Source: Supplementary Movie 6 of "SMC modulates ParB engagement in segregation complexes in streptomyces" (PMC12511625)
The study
The authors label ParB with HaloTag in the filamentous bacterium Streptomyces venezuelae and compare its behaviour in strains with and without SMC, using time-lapse imaging, single-molecule tracking and photobleaching.

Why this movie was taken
It is the FRAP recording for the control strain that has SMC (KP006: parAB deleted, ParB-HaloTag made from the native promoter). Young vegetative hyphae from a 5 h culture lie on an agarose pad at 30 °C. Red is ParB-HaloTag stained with Janelia Fluor 549; grey is brightfield, overlaid in one panel. A rectangle covering a fluorescent complex near the hyphal tip was bleached with a confocal laser. Three frames were taken before bleaching and 19 after, 30 s apart; the printed clock runs from -45 to 540 s. Pixel size is stated as 70 nm; the length of the scale bar is not given for this movie.

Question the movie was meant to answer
How does the fluorescence of the bleached ParB complex behave over the minutes after bleaching?

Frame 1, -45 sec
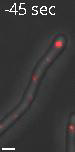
This hypha is one long multigenomic cell compartment, and its ParB is concentrated at discrete complexes on several chromosomes. In work on Streptomyces and other bacteria, ParB dimers bind parS sites clustered near the replication origin, close into clamps when they bind CTP, and slide onto neighbouring DNA. They come off when the clamp opens, so a complex can keep its place while its molecules turn over. In other bacteria ParB also helps load SMC, which is present here. In young S. venezuelae hyphae SMC helps hold the leading origin complex toward the tip (PMC13121528), whereas its alignment of the chromosome arms is still weak during vegetative growth and develops toward sporulation (PMC8410768).

Before bleaching, ParB-HaloTag is strongly concentrated in one complex about 0.7 µm behind the tip. Weaker foci lie at intervals down the hypha, probably marking other origin regions, and a neighbouring hypha also has a focus near its end. In S. coelicolor the tip-proximal complex is likewise the brightest and is anchored through ParA at the tip (PMC5157956). Here it probably holds more ParB, either because ParA there favours assembly or because it spans more than one origin copy, though focus differences could contribute.

Bleaching will destroy the dye in the tip complex while leaving the protein. Any recovery should then report labelled ParB arriving from the cytoplasm or other complexes; little recovery would mean slow exchange or too small a labelled reserve.

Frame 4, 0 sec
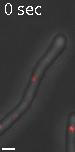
The laser has extinguished the dye on ParB in the tip complex, so the complex is now invisible although its ParB is presumably still bound to the DNA. Over the three pre-bleach frames it stayed bright and in place, so its abrupt loss at 0 s is bleaching, not gradual dispersal. The hyphal outline is unchanged, with no visible sign of gross damage. The neighbouring hypha's complex is as bright as before, which argues against a general loss of focus or signal.

Within the bleached hypha the other ParB foci dim at the same moment. The mid-hyphal complex still shines but is about a fifth weaker, the faint one beyond it is almost gone, and the weak focus just behind the tip disappears. That last focus probably lay in or near the bleached area. Stray laser light, or bleached ParB already exchanging through the shared cytoplasm, could have dimmed the rest, but so could a small local focus shift or compression hiding faint signal.

This strain lacks the native parAB genes, but published work with the same strain describes the added construct as parAB-HaloTag (PMC13121528). ParA should therefore be supplied along with the tagged ParB, so the tip complex could be ParA-anchored; nothing here images ParA.

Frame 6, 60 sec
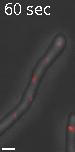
Labelled ParB is already re-entering the bleached tip complex, but only a little of it. A weak signal is back at its original place by 30 s and slightly stronger at 60 s, still less than a tenth of its pre-bleach level. The parS-bearing DNA there probably kept its place while the first bleached dimers left and fluorescent ones loaded from the shared cytoplasm. New synthesis is an unlikely source in 30 s, but some dye molecules recovering from a reversible dark state could contribute. Two points this close to detection do not show whether fast and slow fractions exist.

The weaker focus just behind the tip has also returned, and by 60 s it lies roughly 0.2 µm farther from the tip than before, a sign that small ParB assemblies can shift along the hypha or exchange between nearby sites. The mid-hyphal complex, a possible donor, shows no further loss since the bleach.

The faint focus beyond it has reappeared at about its earlier strength too, so its dimming at 0 s was probably a focus or detection fluctuation rather than lasting depletion of labelled ParB.

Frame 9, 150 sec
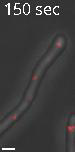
The bleached complex is still exchanging its ParB: after staying faint through 90 s, it brightens at 120 s and again at 150 s into a compact focus at its original place, reaching roughly a fifth to a quarter of its pre-bleach level. The origin region has probably stayed put while dark dimers left and labelled ones loaded at parS and spread onto nearby DNA. For comparison, Caulobacter ParB foci recover with a half-time near one minute (PMC10387095), so visible refilling here is slow, perhaps because the complex is large relative to the labelled ParB left to supply it.

The weak focus just behind the tip fades by 120 s and is not distinct at 150 s. Its ParB may have dispersed or exchanged into the shared pool, but no movement toward the tip is visible. The mid-hyphal complex looks somewhat smaller and dimmer, as a donor might, while a focus farther back brightens at 150 s. Such uneven changes also fit focus shifts or imaging bleaching, so they do not identify the donor. The neighbouring hypha's complex remains bright.

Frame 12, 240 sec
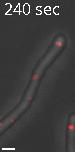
The tip complex keeps replacing bleached ParB with labelled ParB, and by 210 to 240 s it is a compact focus that outshines the mid-hyphal complex, though it has regained only about a third to two-fifths of its pre-bleach signal. Recovering its rank as the hypha's brightest complex suggests that its ParB-binding DNA still offers the largest loading capacity. A gain continuing over four minutes fits gradual unloading and reloading of ParB better than a brief dye dark-state recovery.

The mid-hyphal complex stays in place and is dimmer than before bleaching, but most of that loss dates from the bleach itself. From 150 to 240 s it fluctuates without a net fall while the tip gains strongly, so it does not look like the main donor. The labelled ParB more likely comes from diffuse protein and from complexes along the whole hypha. The neighbouring hypha's complex is still bright, so general imaging bleaching is slight.

The distal focus weakens at 180 s, brightens at 210 s and weakens again, so its signal is flickering. It also appears to have moved about 0.3 µm away from the tip since the first minute, while the tip complex has kept its place. Origins behind the leading one are also the freer ones in S. coelicolor (PMC5157956). The small focus behind the tip has not returned, so its ParB–DNA assembly may have been transient or is now below detection.

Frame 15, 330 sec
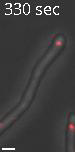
The tip complex now gains labelled ParB only slowly. From 240 to 330 s it stays compact and in place and creeps up by a few per cent of its pre-bleach level, to roughly 40 to 45%. Loading of labelled dimers is probably approaching balance with their loss but has not clearly reached it.

The mid-hyphal complex behaves differently. Its ParB signal weakens at 270 s, stretches into faint patches along the hypha at 300 s, and is undetectable at 330 s. The focus beyond it also fades out, while the tip and neighbouring-hypha complexes remain bright. ParB may have spread or dissociated there, or two origin regions may have moved apart at 300 s, but a local focus change or video compression could also hide weak signal, so this does not show that the complexes disassembled.

The mid-hyphal loss falls in a period when the tip gains little, so a direct handover of its ParB to the tip is unlikely.

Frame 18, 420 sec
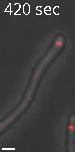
The tip complex keeps its regained ParB from 330 to 420 s, with at most a few per cent further gain. It keeps its place and rank, with only slight changes in shape, which fits loading and unloading drawing close to balance at less than half the pre-bleach signal. That does not mean the ParB has stopped exchanging: once bleached and labelled dimers are mixed, swapping one for another no longer changes the signal. Nor does it prove an immobile fraction. Before bleaching this complex held more than half of the focal ParB signal visible in the hypha, so bleaching it left a smaller labelled reserve to share.

A faint ParB focus is back in mid-hypha at 360 s and persists through 420 s, and another weak one appears farther from the tip at 420 s. Origin regions there probably kept some ParB all along, with the signal hovering near detection, so the loss at 330 s now looks more like focus or compression than disassembly. Reloading after a brief loss remains possible. These foci are still much weaker than the tip complex, consistent with smaller ParB assemblies. The neighbouring hypha's complex stays bright, so imaging has not strongly depleted the dye there.

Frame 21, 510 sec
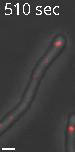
The tip complex keeps its regained ParB from 420 to 510 s, compact and in place, with no clear gain within this interval. Over the longer span since 240 s its signal has still crept up, by about a sixth to a third of its 240 s value. Exchange is therefore probably close to balance while slow refilling continues, and this does not show that all the ParB was exchanged.

Along the rest of the hypha, weak ParB foci come and go at separate sites. The mid-hyphal focus is lost at 450 and 480 s and returns at the same place at 510 s, just as the next focus back fades. This supports small assemblies near the detection limit, probably on origin regions that stay put, rather than repeated disassembly.

A faint focus behind the tip complex appears at 480 s and persists at 510 s. It lies where the small one was at 60 to 90 s, so it is probably the same origin region, with its ParB back above detection, although a different region gathering labelled ParB remains possible. The neighbouring hypha's complex remains bright.

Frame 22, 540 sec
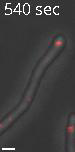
The tip complex ends the recording with its regained ParB still in place, compact and as bright as at 510 s or slightly brighter, at about half its pre-bleach signal. ParB has therefore partly refilled a bleached complex within minutes, reaching half of its final gain at about 150 to 170 s, most of it by 240 s, and creeping up since. The DNA site evidently outlasts the residence of many individual dimers, as expected if CTP-dependent clamps keep opening and reloading. How much of the original ParB was exchangeable cannot be read from this: the tip complex held much of the hypha's label, so bleaching it lowers the level that even complete exchange could restore.

Behind the tip, the weak focus seen at 480 and 510 s is now barely detectable and the mid-hyphal one is lost, while the next focus back reappears. The tip shows at most a small gain, so directed transfer of ParB is not indicated. Small assemblies near detection, with compression hiding faint signal, remain the simplest explanation; the focus behind the tip therefore gives no firm evidence of a newly gathering origin complex. SMC's contribution cannot be judged from this hypha alone.

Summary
ParB marks the origin regions of several chromosomes sharing one hyphal compartment. From other work, ParB dimers load at parS, clamp onto DNA when they bind CTP, slide outward and later release, so a complex can outlast its molecules. Before bleaching (-45 s), the brightest complex lay about 0.7 µm behind the tip, with weaker ones down the hypha. Bleaching extinguished the tip complex by 0 s and coincided with a drop of about a fifth in the mid-hyphal one. A faint signal was back by 30 s, and a compact focus rebuilt at the same site between 120 and 240 s, becoming the hypha's brightest again. It then stayed in place and crept up more slowly to 540 s, as loading and unloading of labelled ParB probably approached balance. Meanwhile the mid-hyphal complex weakened, flickered near detection and was absent at 540 s, while the neighbouring hypha's complex stayed bright. Labelled ParB presumably came from the hypha's shared pool, but no transfer was visible.

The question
The bleached ParB complex recovers its fluorescence in place but only partly: roughly 7% of its pre-bleach signal at 30 s, 9% at 60 to 90 s, 21 to 26% at 150 s, 33 to 40% at 240 s and about half at 540 s, still rising slowly. Half of the final gain is reached at about 150 to 170 s. ParB is therefore exchanging within minutes rather than permanently bound, apparently more slowly than the half-time near one minute reported for Caulobacter ParB foci (PMC10387095). These are estimates from one complex in a compressed overlay sampled every 30 s. They do not give a mobile fraction: the tip complex held about 60% of the focal signal visible in its hypha, so bleaching it removed much of the label that could return. The matching recording of the SMC-lacking strain also recovers in place, so exchange does not require SMC; one hypha of each cannot show whether SMC changes its rate.

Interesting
The tip complex regains its rank as the hypha's brightest. In S. coelicolor the tip-proximal complex is also brightest, ParA sits at the tip, and ParA is needed for efficient ParB assembly (PMC5157956). Tip ParA could explain the rank here, and so could several origin copies. I am confident of the rank, not the cause. Counting an origin-proximal label while measuring ParB, with and without ParA, would test this.

The mid-hyphal complex fades while the neighbouring hypha's persists. Bleaching may have depleted a shared labelled pool, but most of the later fade falls at 240 to 330 s, when the tip gains little, so the small complex may instead have dispersed or left focus. Confidence is low. Z-stacks with summed intensity, and mock-bleached hyphae, would separate these.

Neither hyphal tip visibly extends. The bleached hypha's edge moves less than about 0.1 µm in nine minutes, whereas S. venezuelae sporogenic hyphae extend at about 7.6 µm per hour (PMC4852455), which would give over 1 µm. Growth is probably slow or paused on the pad; a bleaching effect alone is unlikely because the neighbour also seems static. The tip complex keeps its distance from the pole while a distal focus appears to shift about 0.3 µm away from the tip, which fits tighter anchoring of the leading origin. Confidence is moderate for growth and low for anchoring. Longer brightfield recordings with and without laser exposure, and strains with and without ParA, would test both.

